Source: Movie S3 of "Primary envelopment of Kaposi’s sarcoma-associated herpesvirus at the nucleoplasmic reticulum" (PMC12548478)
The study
The authors use electron microscopy, immunofluorescence and live imaging to study how new KSHV capsids leave the nucleus, and whether infoldings of the nuclear membrane (nucleoplasmic reticulum, NR) are involved.

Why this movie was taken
To follow capsids in a living cell. iSLK cells carrying BAC16-ORF65_mScarlet-gM_mNeon virus were reactivated from latency with doxycycline and sodium butyrate and filmed about 72 h later. Red: small capsid protein ORF65-mScarlet. Green: DiOC6, a polar lipid dye for nuclear and other membranes (Methods instead names BDP 630/650); viral envelope protein gM-mNeon is also green, described as much fainter. Spinning-disk confocal, 100x oil, 6 z-slices, about 18 s between time points. Single merged view; clock and 500 nm scale bar printed. The movie is a tour that cycles through time points, so the clock need not run forward (first supplied frame 18.136 s, last 0 s), and the viewpoint may change.

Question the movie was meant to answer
Where is the red capsid signal relative to the green-stained membranes, and does its position change between time points?

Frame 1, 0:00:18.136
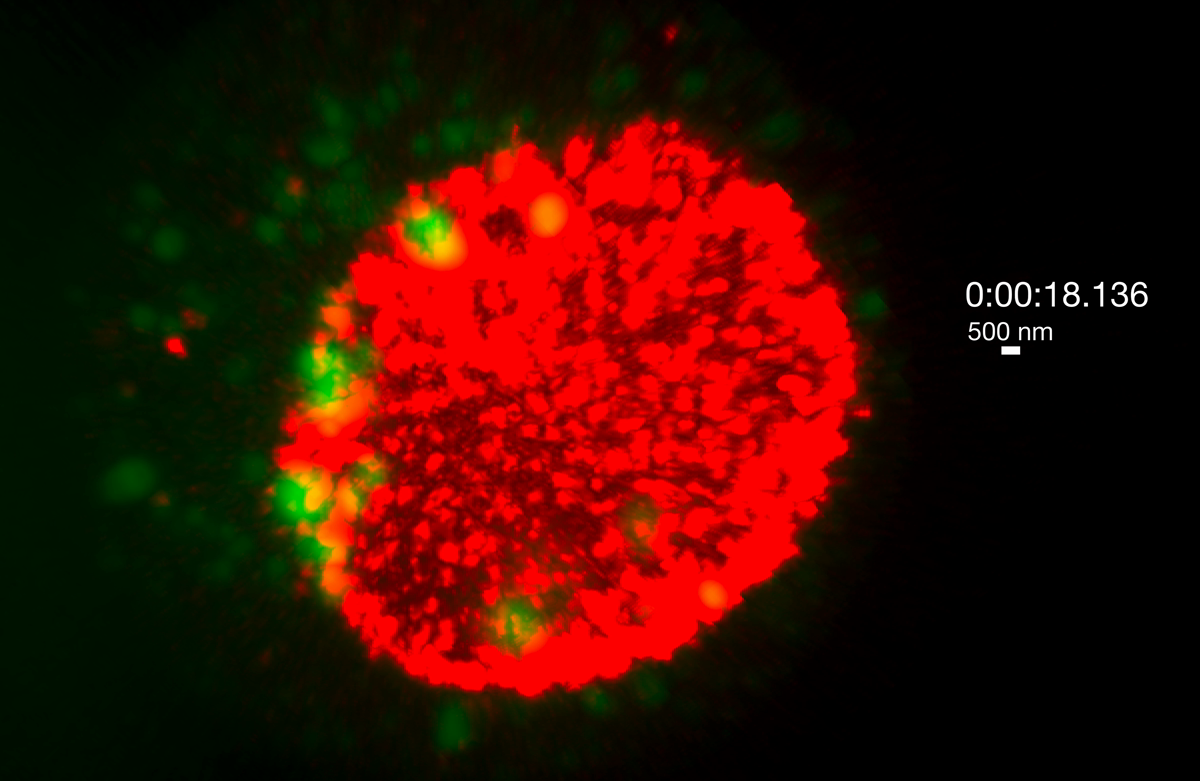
This is the nucleus of an iSLK cell about three days into KSHV lytic replication, operating as a capsid factory. Herpesviruses replicate their DNA and assemble capsids in the nucleus, and a capsid of roughly 125 nm is too large for a nuclear pore. In herpesviruses generally, the nuclear egress complex wraps the capsid in inner nuclear membrane. That coat then fuses with the outer membrane, freeing the capsid into the cytoplasm for tegument and its final envelope. Nucleoplasmic reticulum, infoldings of the nuclear envelope, could bring this exit surface deep into the nucleus. The movie tests where capsids sit relative to such membranes.

Here ORF65-mScarlet fills a nucleus about 17 by 14 µm, clumped in the interior and nearly continuous at much of the rim, so capsid protein has accumulated heavily. Display saturation prevents counting capsids or separating them from unassembled ORF65, and dim dye disappears wherever ORF65 is dense, so weakly stained envelope or folds would be missed. Rounded membrane bodies cluster along one flank of the nucleus, and a few lie within its outline, several overlapping capsid signal. These are possible infoldings, though membrane above or below the nucleus could look the same in this view.

At the lower of the two main flank bodies, ORF65 clumps overlap the side facing the nucleus, and three faint ORF65 spots sit against its cytoplasmic edge, about 1 µm from its centre, where exiting capsids would emerge. Farther out, dim, rounded membrane-stained bodies, probably vesicles or lipid droplets, surround the nucleus with only scattered ORF65 spots, which may be capsids that have already left. One time point cannot show movement.

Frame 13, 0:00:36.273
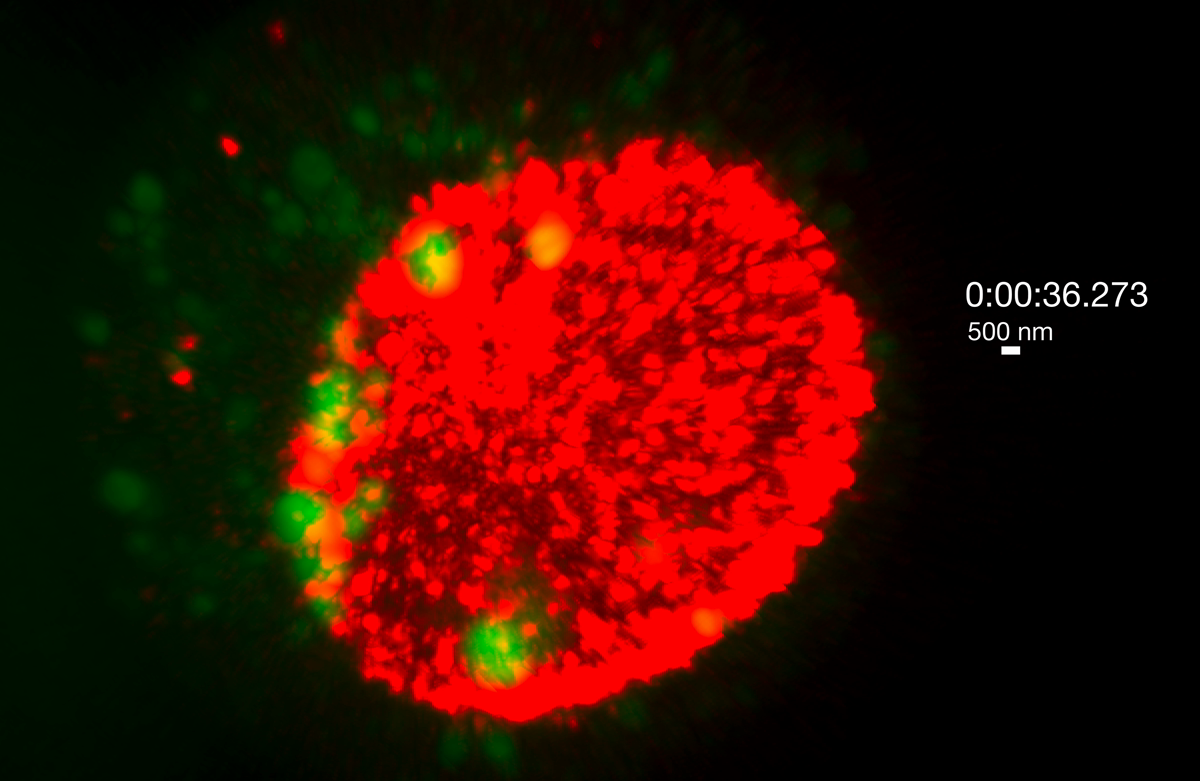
ORF65 spots at the flank now lie where capsids leaving an infolding would be expected. At 18 s three faint spots touched the cytoplasmic edge of the lower flank body, about 1 µm from its centre; now a group of three similarly faint spots lies about 2 µm from it, in the cytoplasm. The ORF65 overlap on that body has also drawn back toward its nuclear side, baring more dye. This is the order expected if capsids cross an infolding, reach its cytoplasmic face and drift free, and it is the best candidate for exit here. However, the spots cannot be followed between two snapshots 18 s apart, other faint spots still sit close to the body, and entry into focus could give the same picture.

The other membrane landmarks hold their arrangement while the whole nucleus shifts by roughly 0.5 µm, from cell movement, stage drift or viewpoint. They look like lasting structures, as infoldings would be, though membrane above or below the nucleus could persist too.

ORF65 clumps in the interior cannot be matched one to one. In HSV-1 nuclei, capsids diffuse subdiffusively at about 0.05–0.09 µm²/s [PMC8673650]; if KSHV capsids are similar, they could move more than 1 µm in 18 s and exchange places. At the upper patch, ORF65 overlap lay mainly on one side and now surrounds much of the dye. The lower patch, about 2 µm wide, brightens while a fainter one nearby nearly vanishes, perhaps through focal shifts. Farther into the cytoplasm, one ORF65 pair stays close to its former site.

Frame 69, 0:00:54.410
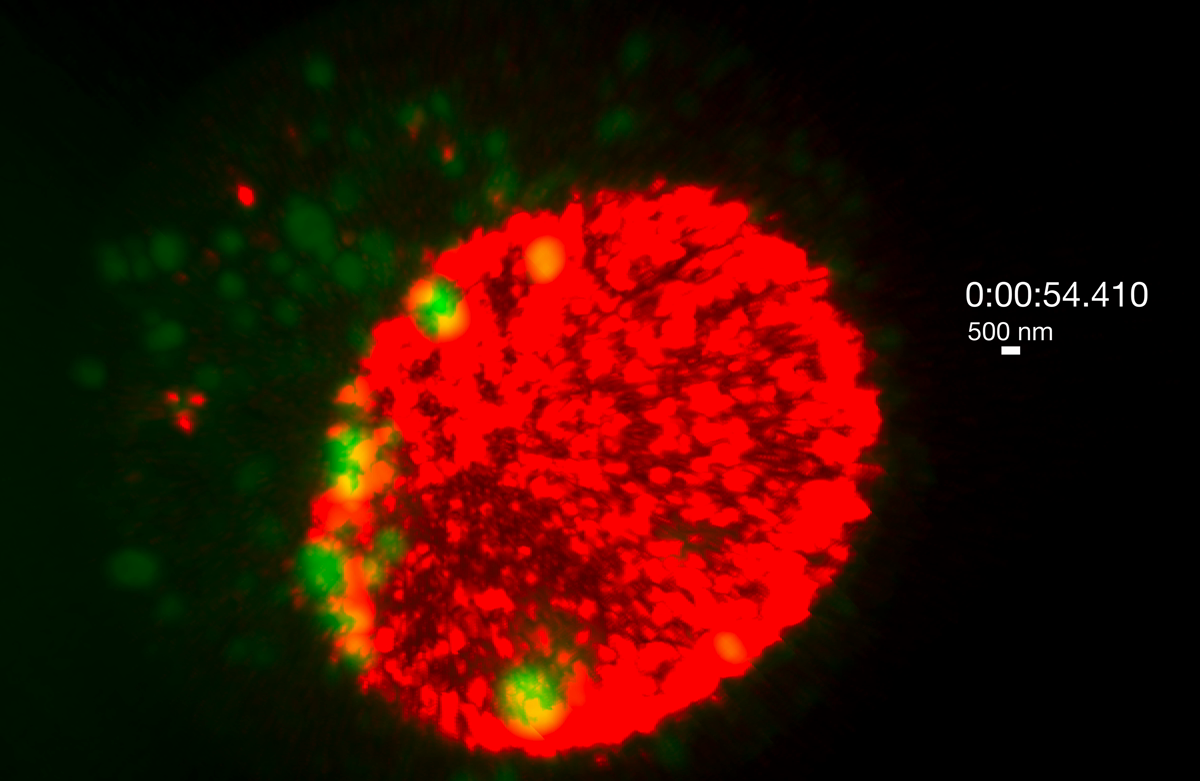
The membrane landmarks of this nucleus persist through a third time point, while ORF65 is again redistributed around them. Nucleus and cytoplasm shift together by about 1 µm, so drift or a changed view explains most of the displacement. Two patches near the upper rim move by unequal amounts, which a tilted view of structures at different depths, or slight nuclear rotation, would produce.

Against the membranes, capsid signal now lies on two opposite sides of the upper patch, with dye between them, and overlaps more of the lower patch's rim-facing side. This is what capsids moving around or along infoldings could look like, but projection could create the same overlap, and no capsid can be followed into a membrane.

Interior clumps still cannot be matched, although the sparser region toward the lower flank persists, so redistribution is not uniform. In the cytoplasm, the ORF65 pair is now three spots: a neighbouring particle may have joined, or entered focus. Egress itself is not seen.

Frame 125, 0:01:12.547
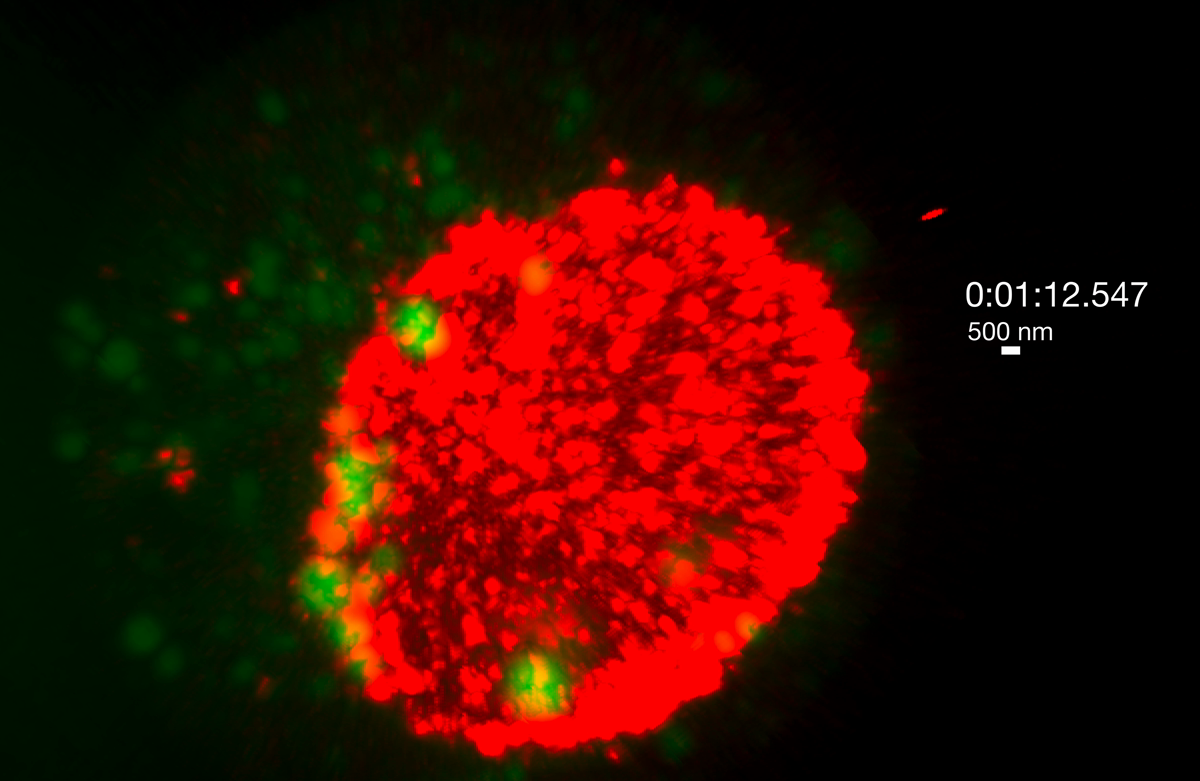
This nucleus is still full of capsid protein, with membrane patches that outlast the capsid arrangement around them. Most landmarks, in nucleus and cytoplasm alike, swing several degrees around the nuclear centre, which favours the earlier rotation or changed-view reading. The three-spot ORF65 group turns with the neighbouring vesicles and keeps its shape, as if tethered or held by crowded cytoplasm; it was not visibly transported.

Around the upper patch, ORF65 overlap has shrunk from two opposite sides to mainly the inward-facing one. The lower patch now looks more separate from the rim, and it fits the common rotation poorly, perhaps because it sits at another depth. Deeper inside, a faint dye area has become clearer with capsid signal beside and over it, a candidate infolding, although tilt or focus could reveal it too. A second overlap spot joins one at the lower rim.

ORF65 also appears just beyond the upper rim, but its path there was not captured, so it is not evidence of egress.

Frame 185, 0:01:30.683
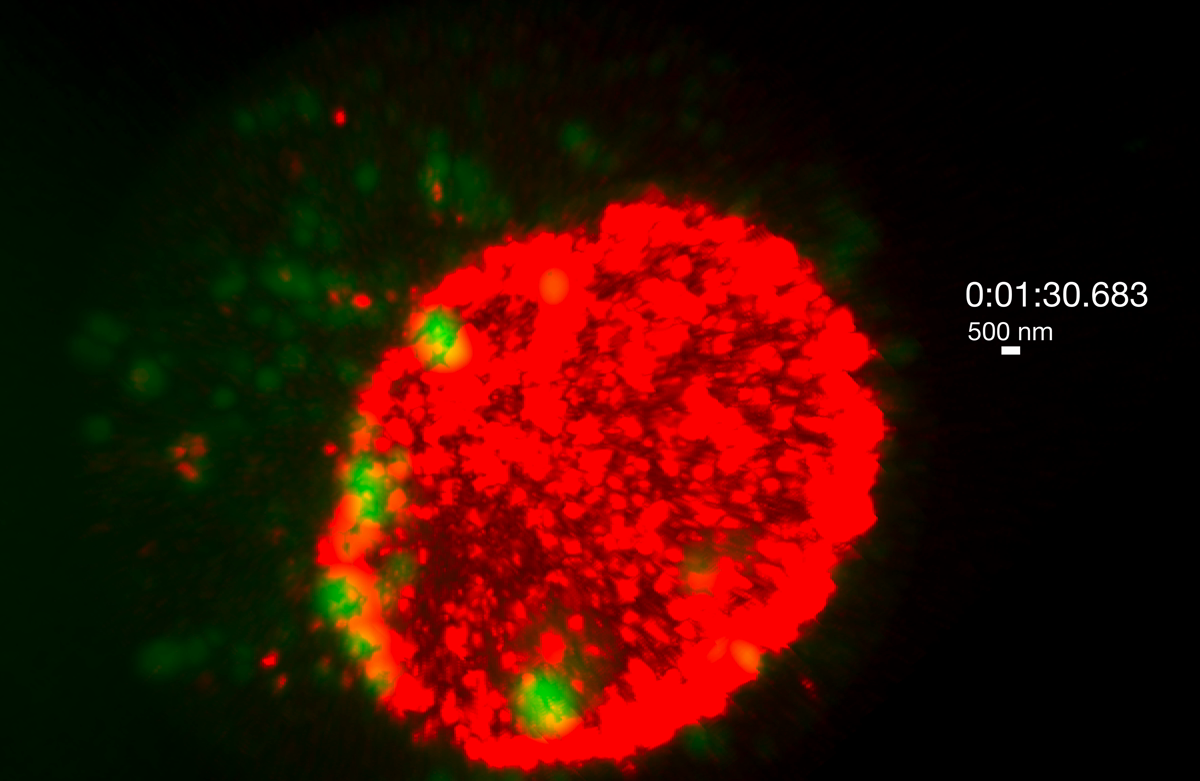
Capsid signal keeps changing around the membranes in this nucleus, this time most clearly at the lower patch. ORF65 overlapped the middle of the dye there and is now mainly on the rim-facing edge, with a separate clump on the inward side, so capsids probably moved off or around it, though a depth change could also clear the overlap. The upper patch keeps its inward-facing overlap. The deep candidate infolding and the lower-rim overlap persist too, which argues against a one-frame focus effect. All these sites shift together by about 0.5–1 µm, and the capsid-poor region near the lower flank remains.

In the cytoplasm, ORF65 spots now lie just outside the flank and near the upper patch, while the one beyond the upper rim is gone. Recent exit, transport or entry into focus could each explain them. The three-spot group is dimmer and moves slightly differently from the nucleus, weakening the earlier tethering idea. No spot is seen crossing the envelope.

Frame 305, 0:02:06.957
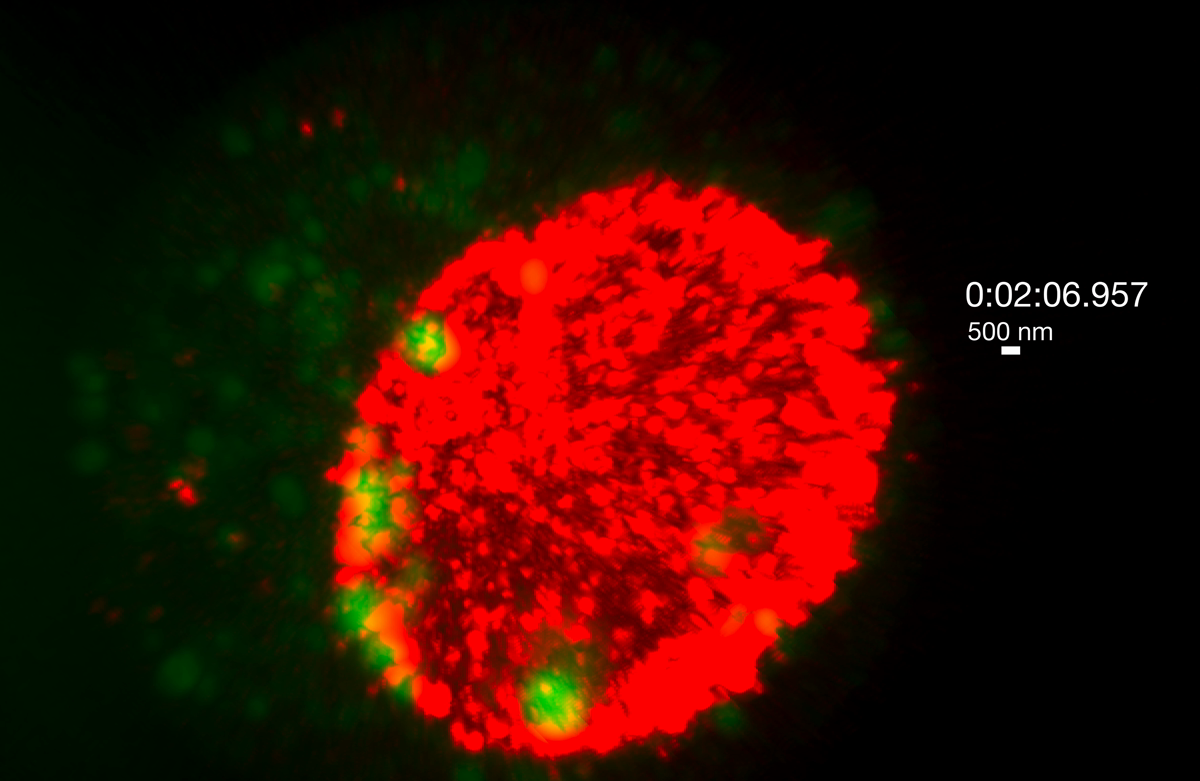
Membrane in the deep candidate infolding now looks more like a pocket that largely excludes nuclear capsids. Its dye-stained area has widened and become nearly free of ORF65, apart from a small clump inside and overlap along one side. A cytoplasm-filled infolding would produce this, although depth or tilt could also expose it, since nucleus and cytoplasm again rotate together by several degrees.

Capsids probably keep moving around the other membrane sites. At the lower patch, the clump on its inward side fades and then disappears, while a small overlap spot now sits within the dye. ORF65 overlap also reaches the middle of the upper patch, having been mainly along its inward-facing edge. Entry into membrane cannot be told from passage above or below.

Outside, a lone ORF65 spot is replaced by a close pair, then two spots almost 1 µm apart, consistent with independently moving particles. Those beside the upper patch vanish, and others appear beyond the opposite rim, with no crossing captured.

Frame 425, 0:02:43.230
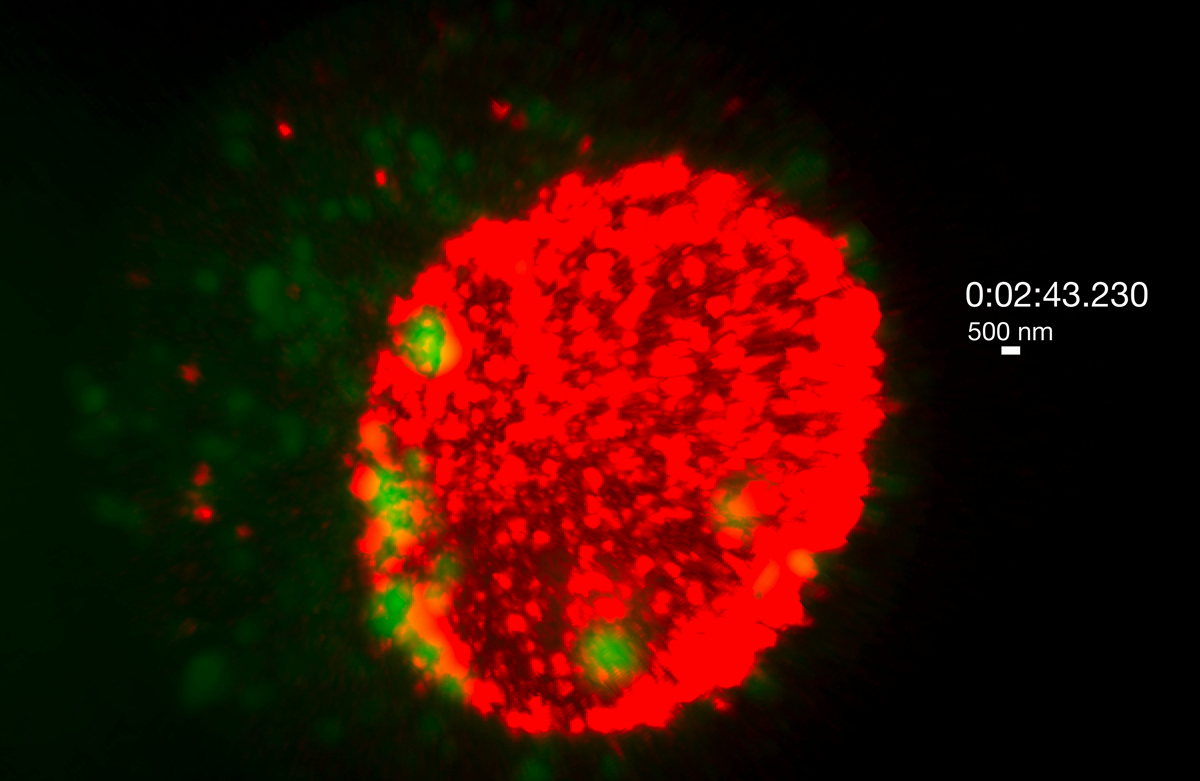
Capsid signal has moved back into the deep candidate pocket, so the earlier reading of a space that excludes capsids is weakened. Its cleared area shrinks and dims within 18 s, then the dye returns with an ORF65 clump over its rim-facing side. Capsids may have moved in around a narrow fold, or a depth change may have brought others into line with it.

The lower patch goes from rim-edge overlap to almost none, with capsid clumps now on its inward side. However, it also separates from the rim by nearly 1 µm more, while the nuclear outline narrows and the landmarks rotate unequally. A tilted view or nuclear rolling would do this if the patch lies at another depth, possibly on the upper or lower nuclear surface. The upper patch again shows overlap mainly along its inward edge.

In the cytoplasm, the spots near the flank persist as a vertical pair, while new ones appear beyond the upper rim; their origin was not captured.

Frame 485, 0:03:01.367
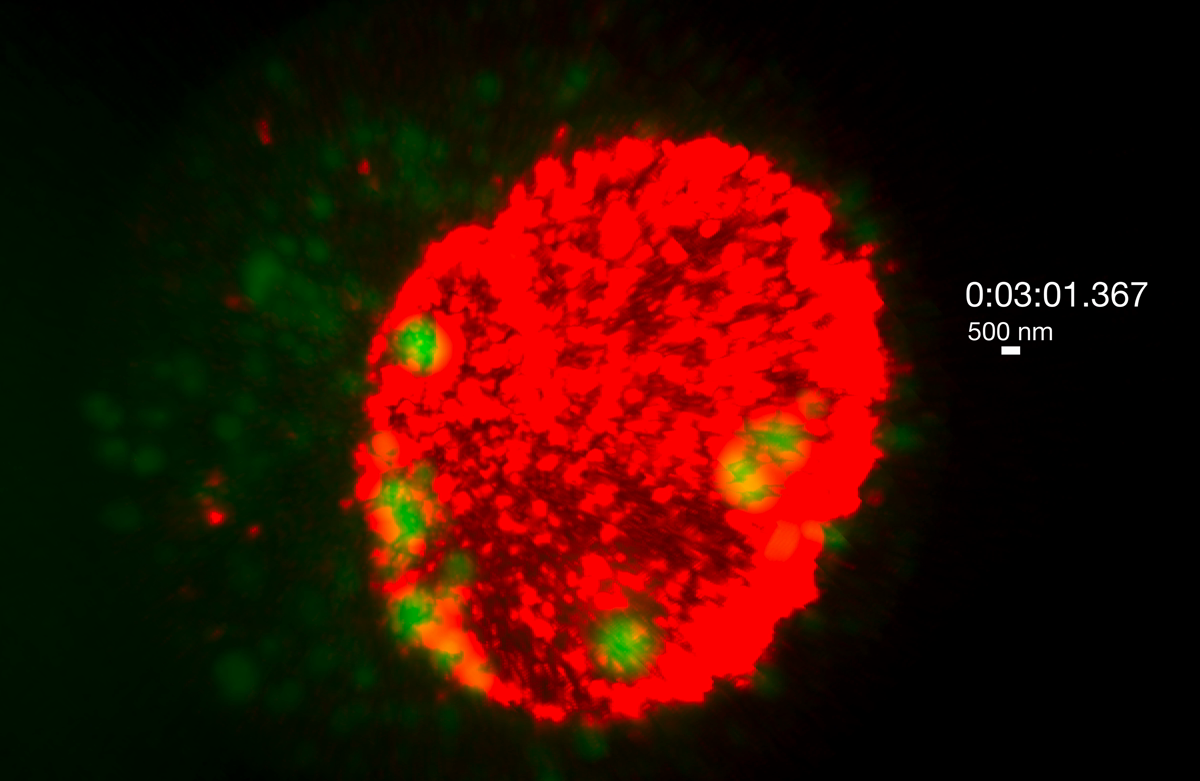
The deep candidate infolding reappears as a much larger, two-lobed membrane area closely bordered by capsid signal. It has gone from a dim patch about 1.5 µm across to one roughly 3.5 µm long, with ORF65 overlapping its margins and most of its inward lobe. The other lobe shows dye near where a capsid clump lay, and a small overlap spot sits beside it. A branched fold with capsids along its walls would look like this. Growing that much membrane in 18 s seems less likely than a fold tilting into view or capsids uncovering it, so the earlier shrinkage was probably not the fold closing.

Nuclear and cytoplasmic landmarks again rotate together. The upper patch keeps its inward-edge overlap; the lower patch stays largely free of it, and the capsid clumps on its inward side thin out. Outside, the vertical ORF65 pair turns with the cell, while a pair beyond the upper rim disappears. No crossing is seen.

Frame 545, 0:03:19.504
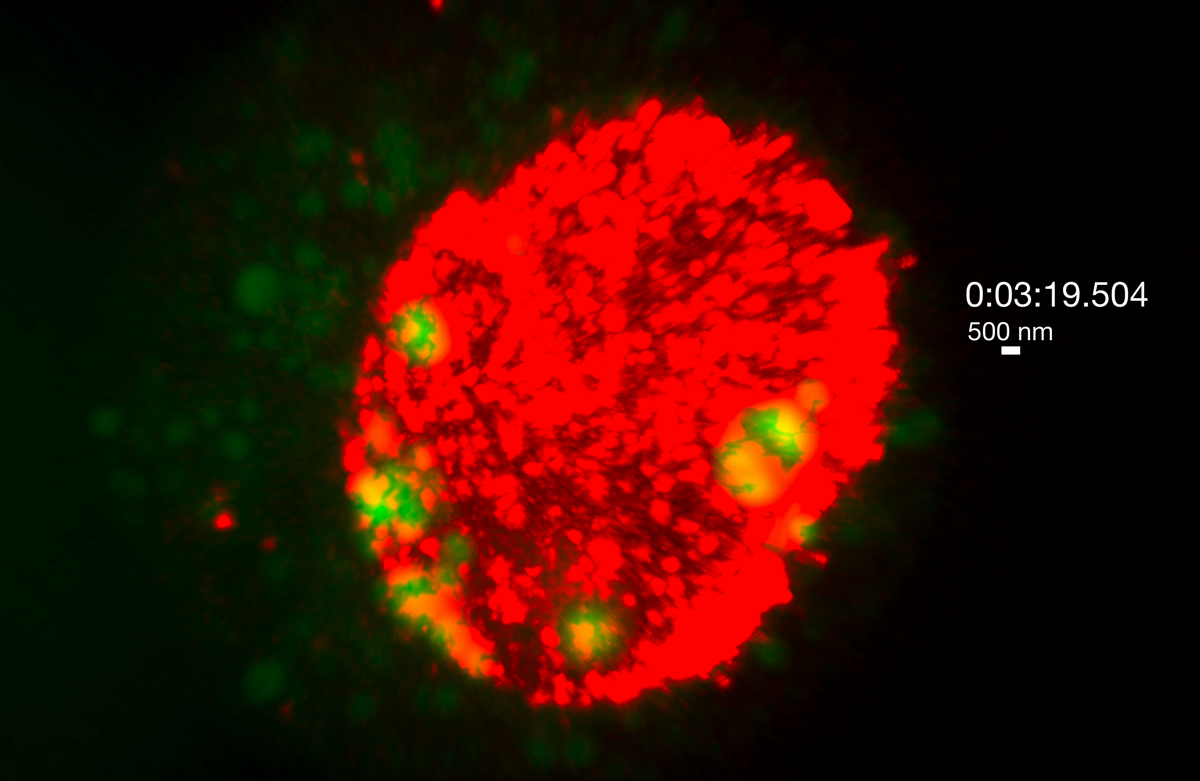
ORF65 overlap now increases at several membrane sites in this nucleus at once. In the deep two-lobed candidate infolding, overlap covers nearly all of the inward lobe and brightens in the other, leaving dye mainly between them. The lower patch, recently almost clear, gains a capsid-positive centre, and the upper patch also shows more overlap, while the flank patches change little. Capsids could be gathering along several folds, but separate sites gaining capsid signal together suggests a shared cause, such as a changed depth or angle.

The deep site keeps its place and lobed outline but brightens and fills out, its dye-stained area rising from about 4 to 6 µm². That continues the previous step's enlargement, as a lasting fold or membrane body coming further into view would, and is less likely to be rapid membrane growth.

Cytoplasmic vesicles and capsid spots turn slightly one way, while the lower patch shifts about 1 µm against them. This fits nuclear rolling or a tilted view of structures at different depths. Outside the flank, one spot of the vertical ORF65 pair nearly disappears while the brighter one persists. No capsid is seen crossing the envelope.

